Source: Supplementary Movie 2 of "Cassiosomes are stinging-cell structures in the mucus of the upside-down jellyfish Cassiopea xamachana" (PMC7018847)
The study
The authors collect mucus released by lab-reared C. xamachana medusae, isolate from it microscopic, irregularly shaped cell masses (about 100-550 µm across) that they call cassiosomes, and examine their structure, origin and behaviour.

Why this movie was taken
It is one of the petri-dish discharge assays. Cassiosomes separated from the mucus are concentrated in a dish of filtered artificial seawater with many live 1-day-old Artemia (brine shrimp) nauplii, offered as potential prey. Companion movies use mucus with cassiosomes removed, or filtered seawater alone. The file opens with a title card, "Isolated cassiosomes". It is a single stereomicroscope colour view on a dark background with grid lines; there is no fluorescent marker. The nauplii are the larger orange-yellow animals; the cassiosomes are the smaller whitish bodies. Frame interval, playback speed and grid spacing are not given; no scale bar or clock is visible in the frames checked.

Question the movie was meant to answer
Does the presence of isolated cassiosomes affect the nauplii, and if so, how and how soon?

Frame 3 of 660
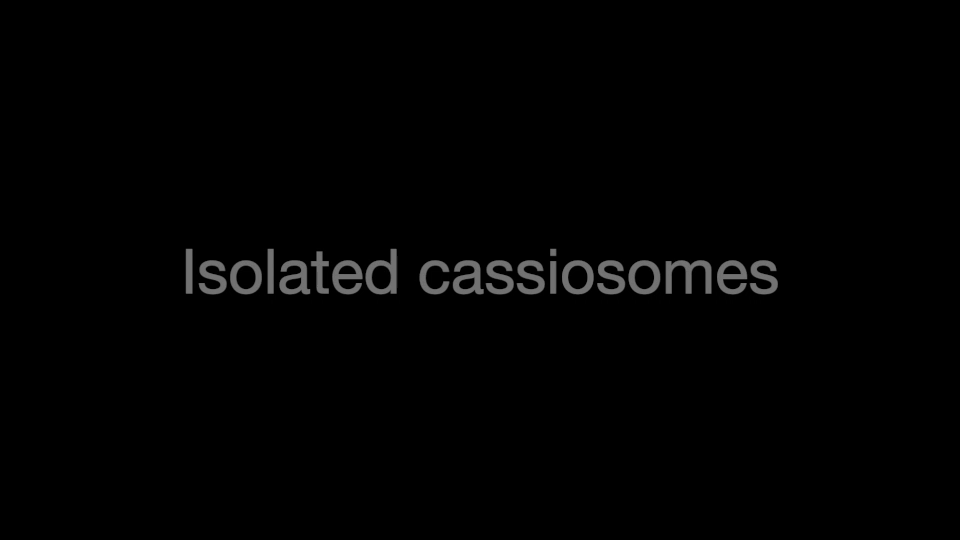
The system pairs cell masses shed by a jellyfish with small crustaceans that could be its prey. Cassiopea rests bell-down with its oral arms raised, hosts photosynthetic algae, and supplements their sugars by catching zooplankton; it also releases mucus carrying cassiosomes. Published descriptions give a cassiosome an outer epithelium of stinging cells (nematocytes) and ciliated cells around a largely acellular core that can hold algal symbionts. The cilia can move the mass without the medusa. Each nematocyte holds a pressurised capsule, the nematocyst, which on suitable mechanical and chemical stimulation everts a tubule within milliseconds and can deliver venom.

One-day-old Artemia nauplii row with jerky strokes of their second antennae and still carry yolk. Their constant swimming should bring them into frequent contact with cassiosomes, and their thin cuticle is probably penetrable. The assay asks whether cassiosomes freed from mucus are enough to impair them. If stinging is the cause, swimming should fail soon after contact, animal by animal; a dissolved toxin would more likely slow many together, touched or not.

The frame shows only the title card, "Isolated cassiosomes", so neither partner is visible and the nauplii's starting activity is still unknown.

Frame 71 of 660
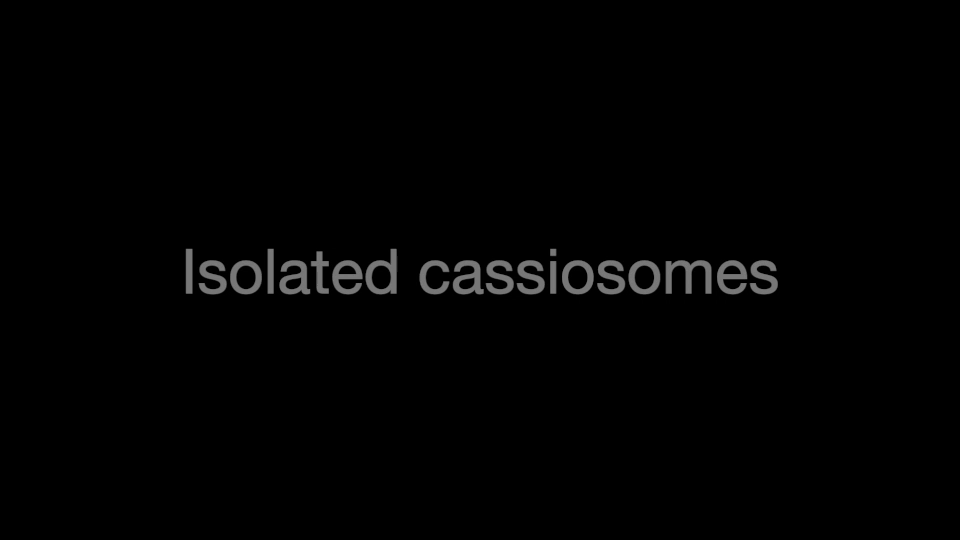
Neither the cassiosomes nor the nauplii have come into view: the title card still fills the frame, so this interval says nothing about swimming, contact or stinging. It also cannot serve as a baseline, because the card gives no indication of how long the two had already shared the dish when filming began.

That gap matters for the first live frame. Nematocyst discharge takes milliseconds, and in other cnidarians stung crustacean prey can fail within seconds, so some nauplii may already be impaired when the dish appears. If most are still rowing then, the cassiosomes have probably met few of them so far; if some already lie still or twitch beside cassiosomes, the onset was missed, and only animals seen to swim, touch and then stop can reveal how quickly contact takes effect.

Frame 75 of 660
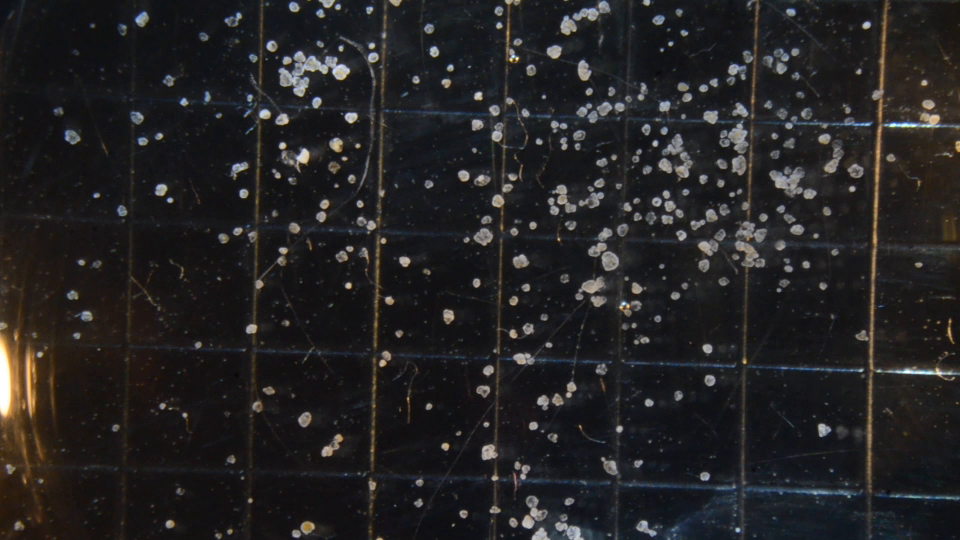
The cassiosomes are now in view as hundreds of separate, irregular pale bodies of varied size, some with a bright rim around a greyer middle, as expected of a cell layer enclosing a largely acellular core. They are crowded in some areas, touching in clumps, and sparse elsewhere. Settling, adhesion or traces of mucus could explain the clumps. Cilia can move them, but a single live frame cannot show movement.

I can find no clear Artemia nauplius among them, so the earlier worry that the animals might already be impaired when the dish appeared looks unfounded: the nauplii have probably not been added or reached this area yet. If they arrive on camera, their first strokes will supply the missing baseline. With stinging bodies this dense, a nauplius should probably meet one within a few strokes in the crowded areas and later in the sparse ones, a difference that could help separate contact stinging from a dissolved toxin.

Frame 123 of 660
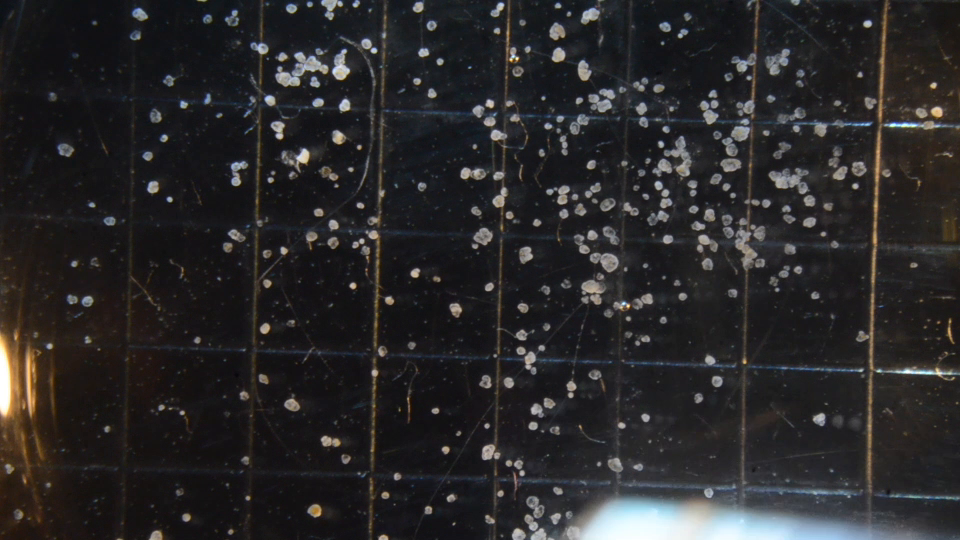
The cassiosomes are moving under their own power before any prey is present. Most shift slowly and steadily, typically by about three quarters of a body width over this interval and by up to about two in the fastest, and neighbours head in different directions: in the sparse area one moves toward a grid line while the body beside it travels almost at right angles. Others, including several large ones, hardly move, and fibres on the dish stay put. A current would carry neighbours together, so beating cilia on each mass are the likely motor, although the cilia themselves are not resolved. The stationary masses may be stuck to the dish or each other, or their cilia may pull against one another.

At this pace cassiosomes hardly hunt; contacts should depend mainly on the nauplii's swimming. I still see no clear nauplius. The blurred, pale object entering at the edge is probably a pipette about to deliver them, in which case the next frames should supply their baseline swimming. Its outflow could also push cassiosomes passively.

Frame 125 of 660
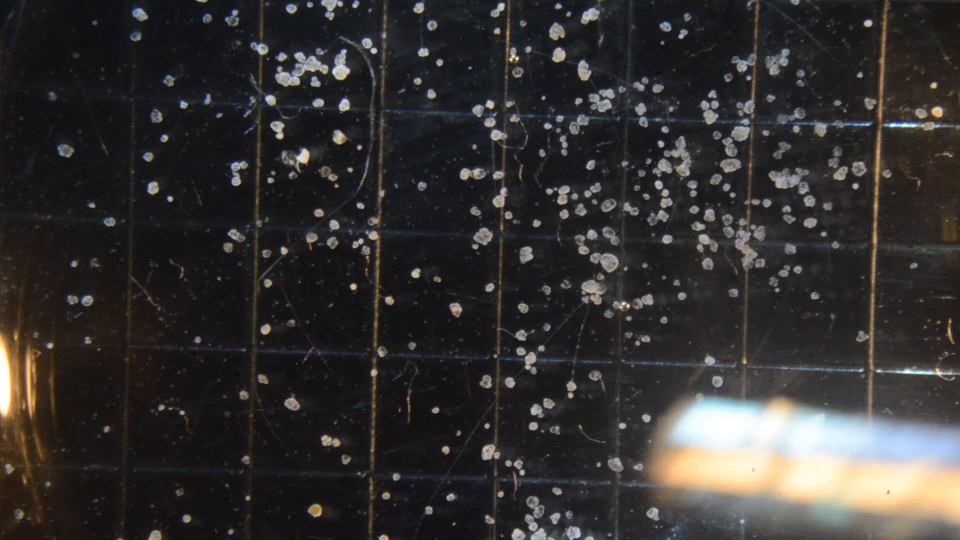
The cassiosomes have not visibly responded to the pipette, which now reaches over the sparsely populated side of the dish. Those that remain uncovered keep their places, including the loose clumps nearest the tip, so no strong outflow has reached them yet. Their slow, probably ciliary gliding is too small to register over so short an interval. The bodies missing beneath the pipette are simply hidden.

No nauplius is recognisable in the water, so encounters with prey have not visibly begun. This is therefore a useful baseline just before the likely delivery: if many cassiosomes suddenly shift together, the cause will be expelled water rather than cilia. Such a flow could also press nauplii against cassiosomes, making the first contacts more frequent than swimming alone would. Contacts after the water settles, by nauplii seen rowing beforehand, will be the cleaner test of whether touch stops them.

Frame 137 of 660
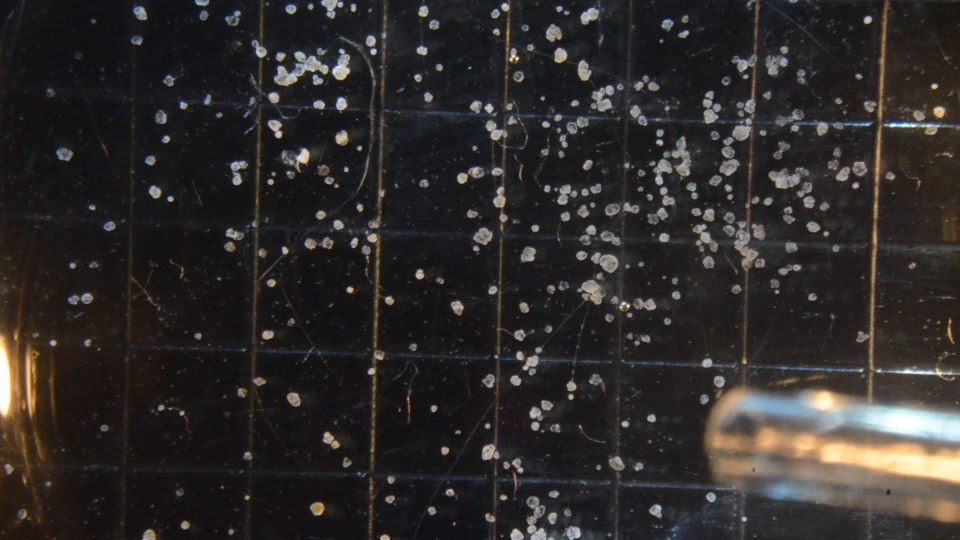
The cassiosomes keep gliding independently while the pipette is lowered beside them. Over this short interval many shift by only a fraction of a body width, and neighbours go different ways: in the sparse area some edge one way along the dish while others move across or back. Larger bodies and touching clumps mostly stay put. The two cassiosomes closest to the tip also barely move, so no strong jet has left the pipette, and scattered headings again favour beating cilia over current. Neither the pipette's approach nor its small movements visibly changes this behaviour.

No nauplius is recognisable in the open water. The bright band inside the tube has become broken and mottled near the tip, which might be nauplii moving toward the opening, but refraction through the wall could look the same. Until animals emerge, there is no evidence of contact or stinging, and the cassiosomes remain an undisturbed, already moving baseline.

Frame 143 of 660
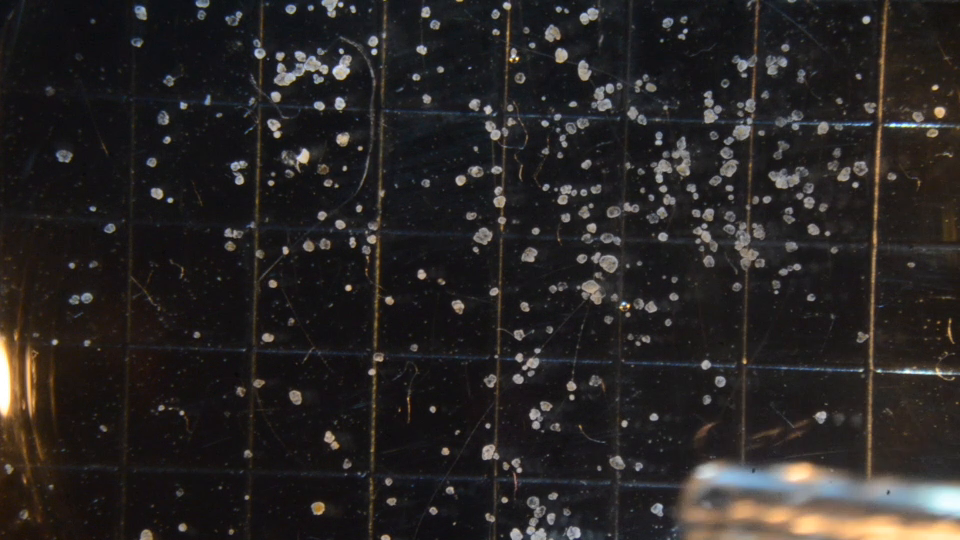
The cassiosomes carry on with their slow, independent gliding, and prey has still not visibly reached them. Over these few frames many bodies in the sparse area shift by only a small fraction of their width, neighbours heading different ways, while the larger masses and touching clumps stay put. That again fits cilia working on each mass better than a shared current.

The pipette slides sideways and uncovers a cassiosome that was hidden beneath it. This body then holds its place as the tube moves on, and the two near the tip barely shift, so neither a strong jet nor a strong wake has reached them.

No nauplius is recognisable in the water. The orange-brown streaks beside the pipette could pass for animals, but they shift along with the tube and are probably light refracted through it. There is still no contact, no sign of stinging, and no record of how healthy nauplii swim here.

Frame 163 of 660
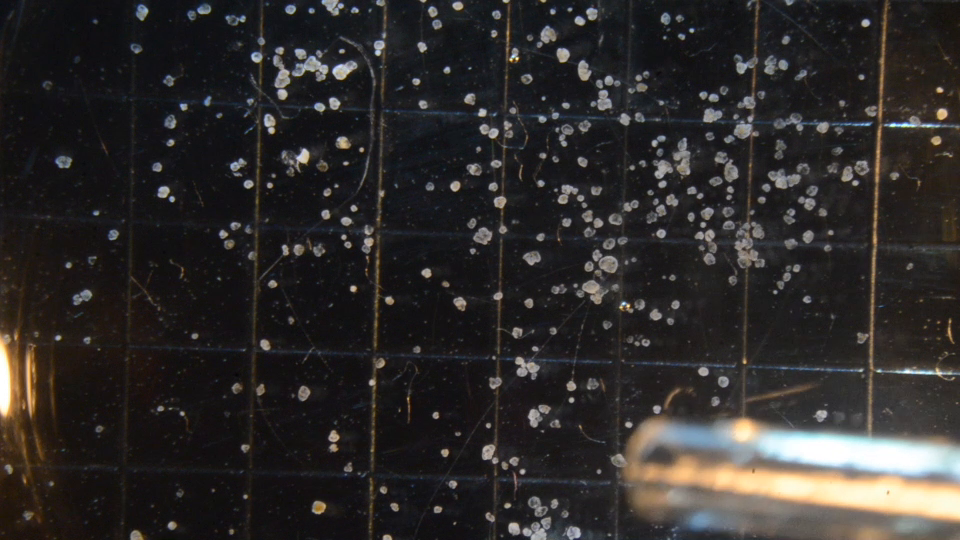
The cassiosomes are slowly rearranging their contacts with one another, still without prey. Two neighbours in the sparsest area, separate before, now touch, and a nearby touching pair has turned to a new angle. Three bodies beside a grid line have drawn into a tight group, while others glide in unrelated directions, typically by about two fifths of a body width and by about a full width in the fastest. That slightly corrects my earlier picture of clumps staying put: many do, but some members swing or slide. Each mass is probably driven by its own cilia, so chance meetings could build clumps. Sticking by residual mucus or surface adhesion is possible, but brief touching cannot show it.

The pipette reaches further in, yet the cassiosome at its tip and those alongside barely move, so no strong outflow has begun. The streaks beside it still travel with the tube, which supports refraction rather than nauplii. No nauplius is recognisable, and stinging remains untested.

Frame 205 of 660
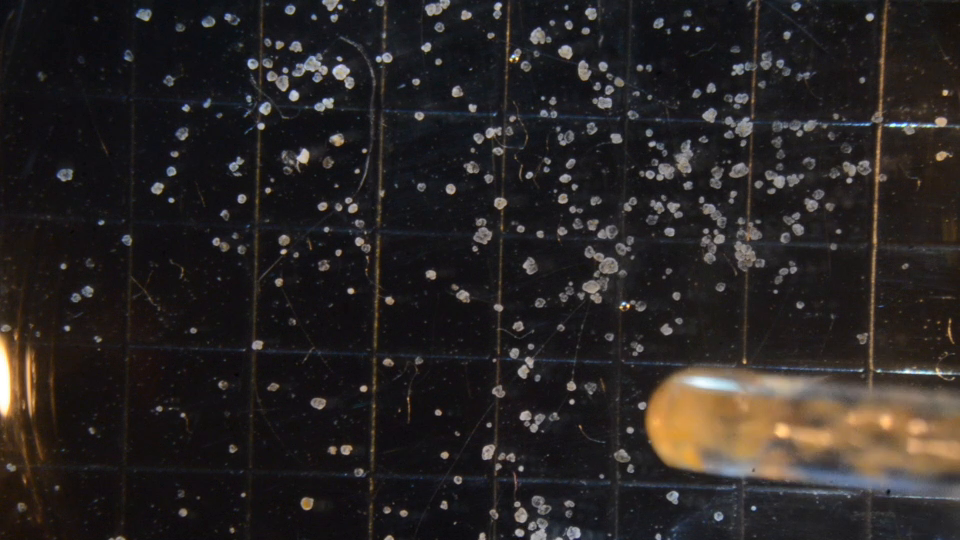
The prey is now at the pipette's mouth but still held back from the cassiosomes. A dense, grainy orange-yellow suspension, almost certainly yolk-bearing Artemia nauplii, slides down the previously clear tube and fills it to the rounded tip, where it stays without spilling out. The mottled band I noted earlier near the tip was therefore probably refraction. The sharp advancing front suggests liquid displacing air, with the tip above the water or only just touching it, so the undisturbed cassiosomes below say little about outflow. The grainy pattern shifts inside the tube, but flow and rowing cannot be told apart, so the nauplii's health is still unconfirmed.

Meanwhile the cassiosomes keep gliding independently: one touching pair in the sparse area swings to a new angle while neighbours drift about a body width in other directions, and the large dense clump stays put. No animal is free in the dish, so stinging remains untested.

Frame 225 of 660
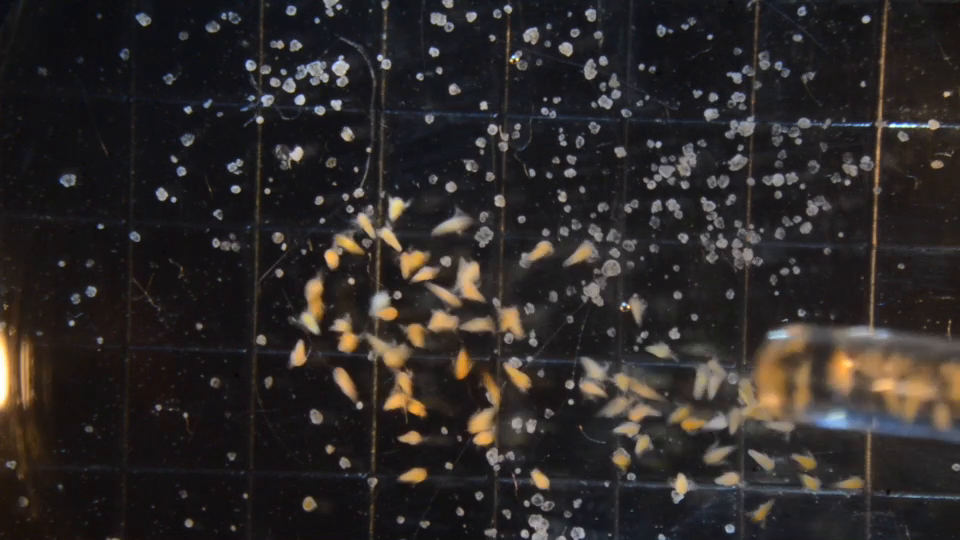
The prey has now been delivered, and the first nauplius has met a cassiosome. The hanging drop joins the dish surface and a jet carries the nauplii out as a streaked bunch. The bunch then slows and breaks up into dozens of separate tapered animals, many with appendages visible at the broad front end, while others remain in the withdrawing tube.

Their early spread is mostly expelled water. Later, neighbours point and shift in different directions, which suggests rowing, but residual flow still confounds it, so this is only a provisional sign of health. Some look paler, probably because of depth or orientation rather than injury.

One nauplius, swept out past the side of the tube, comes down against a single cassiosome. From about frame 219 the two stay together through the last frames while the animal swings about and its limbs remain blurred, as if still beating. That fits an early hold by discharged nematocyst tubules, although discharge is not resolved and flow brought the two together. Most other cassiosomes are jolted as the drop lands but end near where they began, and nauplii passing above them need not be touching. No limb arrest is evident yet.

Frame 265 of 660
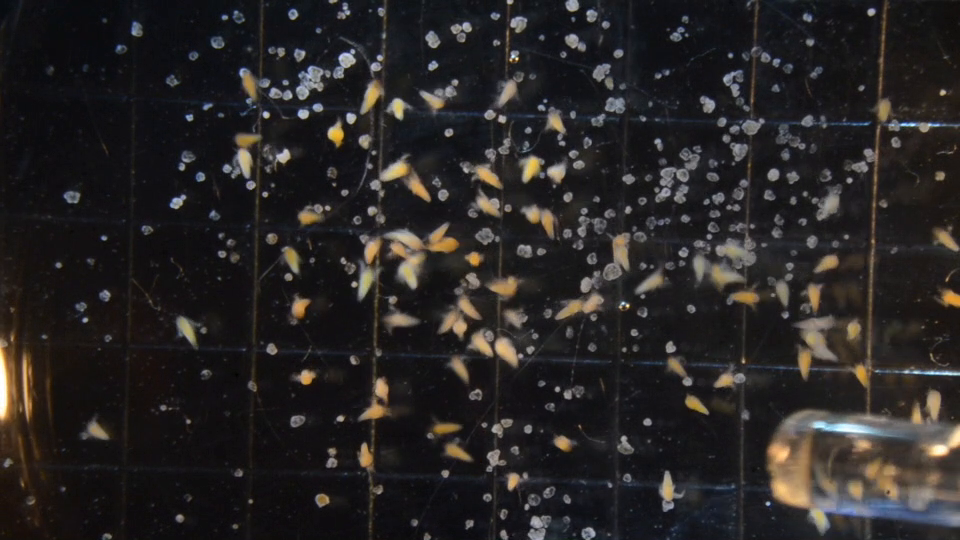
The nauplii are now spreading by what looks increasingly like their own swimming, while the first ones are being held by cassiosomes. The pipette touches the surface once more and its load thins, so part of the spread is still driven by water. After it lifts away, however, animals keep changing position and heading independently, with no general slowing such as a fast-acting dissolved toxin might cause.

The nauplius already joined to a cassiosome shows what contact can do. Pinned by its broad, limb-bearing end, it first rocks from side to side with its limbs blurred by movement. Over roughly 40 frames after the touch the movement fades, and by about frame 261 one antenna lies curled in a fixed posture. Its neighbours swim off meanwhile. Holding first and limb arrest second is the order expected if tubules tether the prey and venom then acts, but discharge is not resolved and this animal arrived in the jet, so handling injury is not excluded.

A second nauplius swims into a small group of cassiosomes and, from about frame 261, stays between them, so a swimming animal can also be stopped there. Cassiosomes are jolted at each touch of the pipette, so water as well as swimming still brings the two together.

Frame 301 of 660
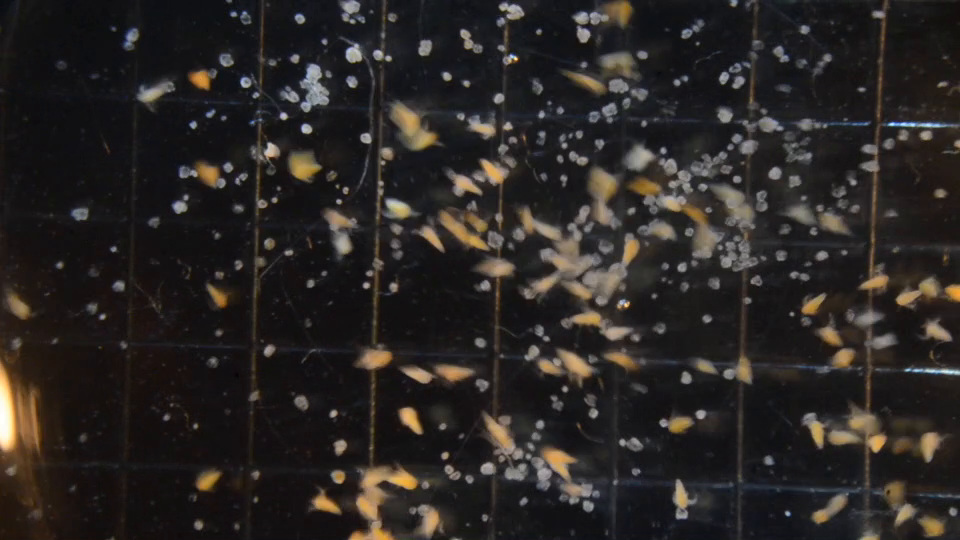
The nauplii are still swimming as a population, so sharing water with cassiosomes has not yet disabled them broadly. Many change place and heading from moment to moment, and some reach open water well away from the release site. More arrive after the pipette has left view, with surface ripples and fresh pulses of flow, so the animals have had unequal exposure.

The first nauplius held by a cassiosome does not recover: its curled antenna keeps the same posture, and when a pulse of water shifts it by about a cassiosome's width, the cassiosome goes with it. Moving as a unit shows real attachment rather than chance overlap, probably by nematocyst tubules, and the still limb points to lasting paralysis. The second keeps its place between two cassiosomes as free swimmers pass, so flow no longer explains why these two stay. Most of the others move too far to follow individually.

Cassiosomes now move in company too: the clump near the lower edge shifts together into the field. Expelled water, perhaps helped by rowing nauplii, probably carries them, since cilia alone gave slower, scattered movement. Flow can therefore bring cassiosomes to prey, qualifying my emphasis on nauplius swimming.

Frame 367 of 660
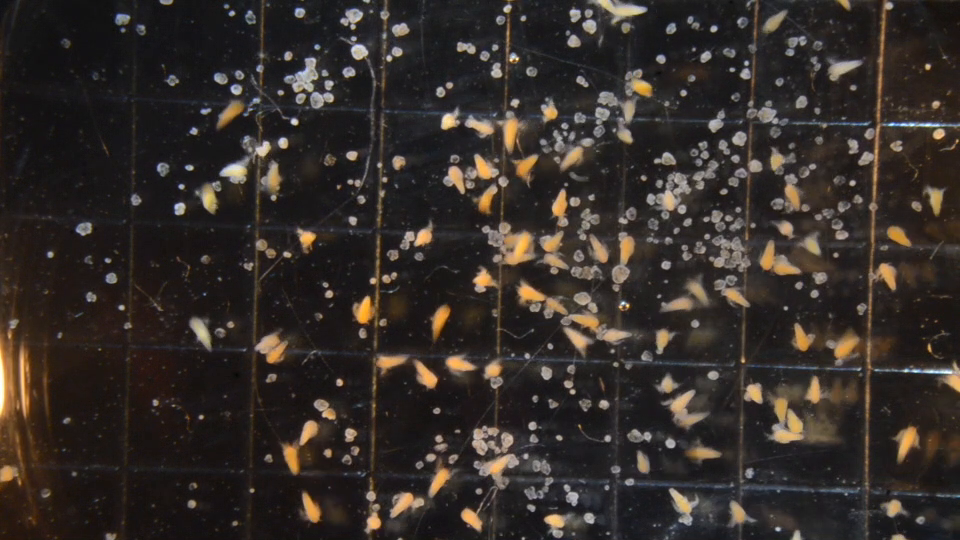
About a dozen nauplii are now held among the cassiosomes, while most of the population still swims. The delivery current has largely died away by about frame 321: the cassiosomes no longer shift in company, yet animals in the sparser water keep changing place and heading, so they are rowing.

A swim-touch-stop sequence can now be followed. Swimming nauplii converge on a lone cassiosome in sparse water; one comes against it at about frames 319-323, swings round, and from about frame 331 stays fixed beside it, its movement fading almost to nothing within some 20 to 25 frames of the touch. The other animals that reached the same spot swim away, so contact does not always stop prey, or their apparent contact was at another depth. Elsewhere a nauplius attached at its limb end flips back and forth around its cassiosome, then quiets to stillness. The first animal caught can be followed to the end of this view, its antenna still curled and the cassiosome still attached.

This order, touch, then struggle in place, then quiet limbs, animal by animal, fits contact stinging that tethers and paralyses far better than a fast, dissolved toxin. Nematocyst discharge itself is not resolved.

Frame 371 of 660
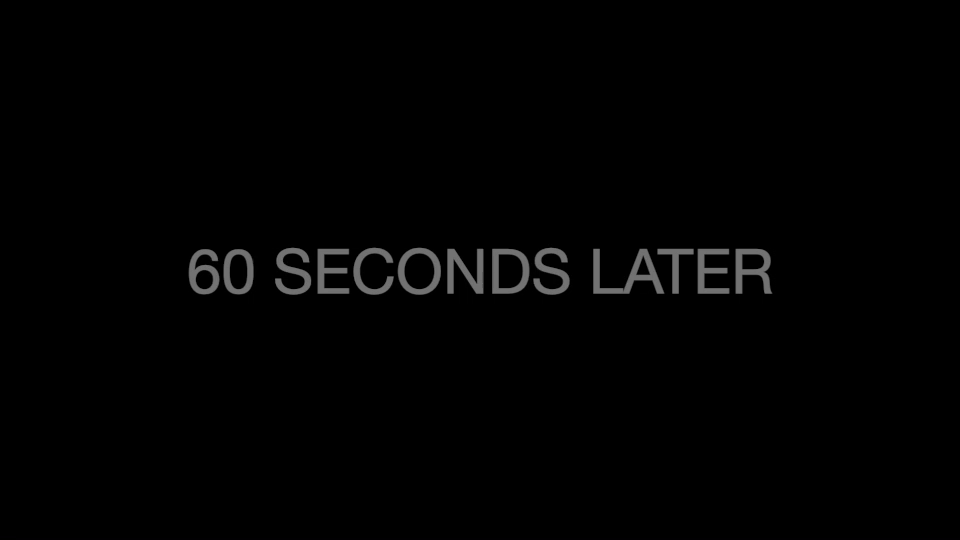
Neither the nauplii nor the cassiosomes can be seen here, because the film cuts to a card reading "60 seconds later". Just before the cut, most nauplii were still swimming, while about a dozen were held beside cassiosomes, one of them in sparse water and several with their limbs already quiet, so that is the state to compare against. The card is the first explicit time given, though it probably counts from the cut rather than from delivery.

A minute is very long compared with nematocyst discharge, and rowing nauplii could meet many cassiosomes in that time, accumulating stings. Any further swim-touch-stop sequences in the gap are lost, and individuals may no longer be matched with certainty. The next live view can therefore show how many animals are impaired, but less about how. Stalled animals beside cassiosomes with swimmers still in open water would favour contact stinging; uniform stillness would fit either repeated contacts or a slower dissolved toxin, leaving the companion controls to help separate them.

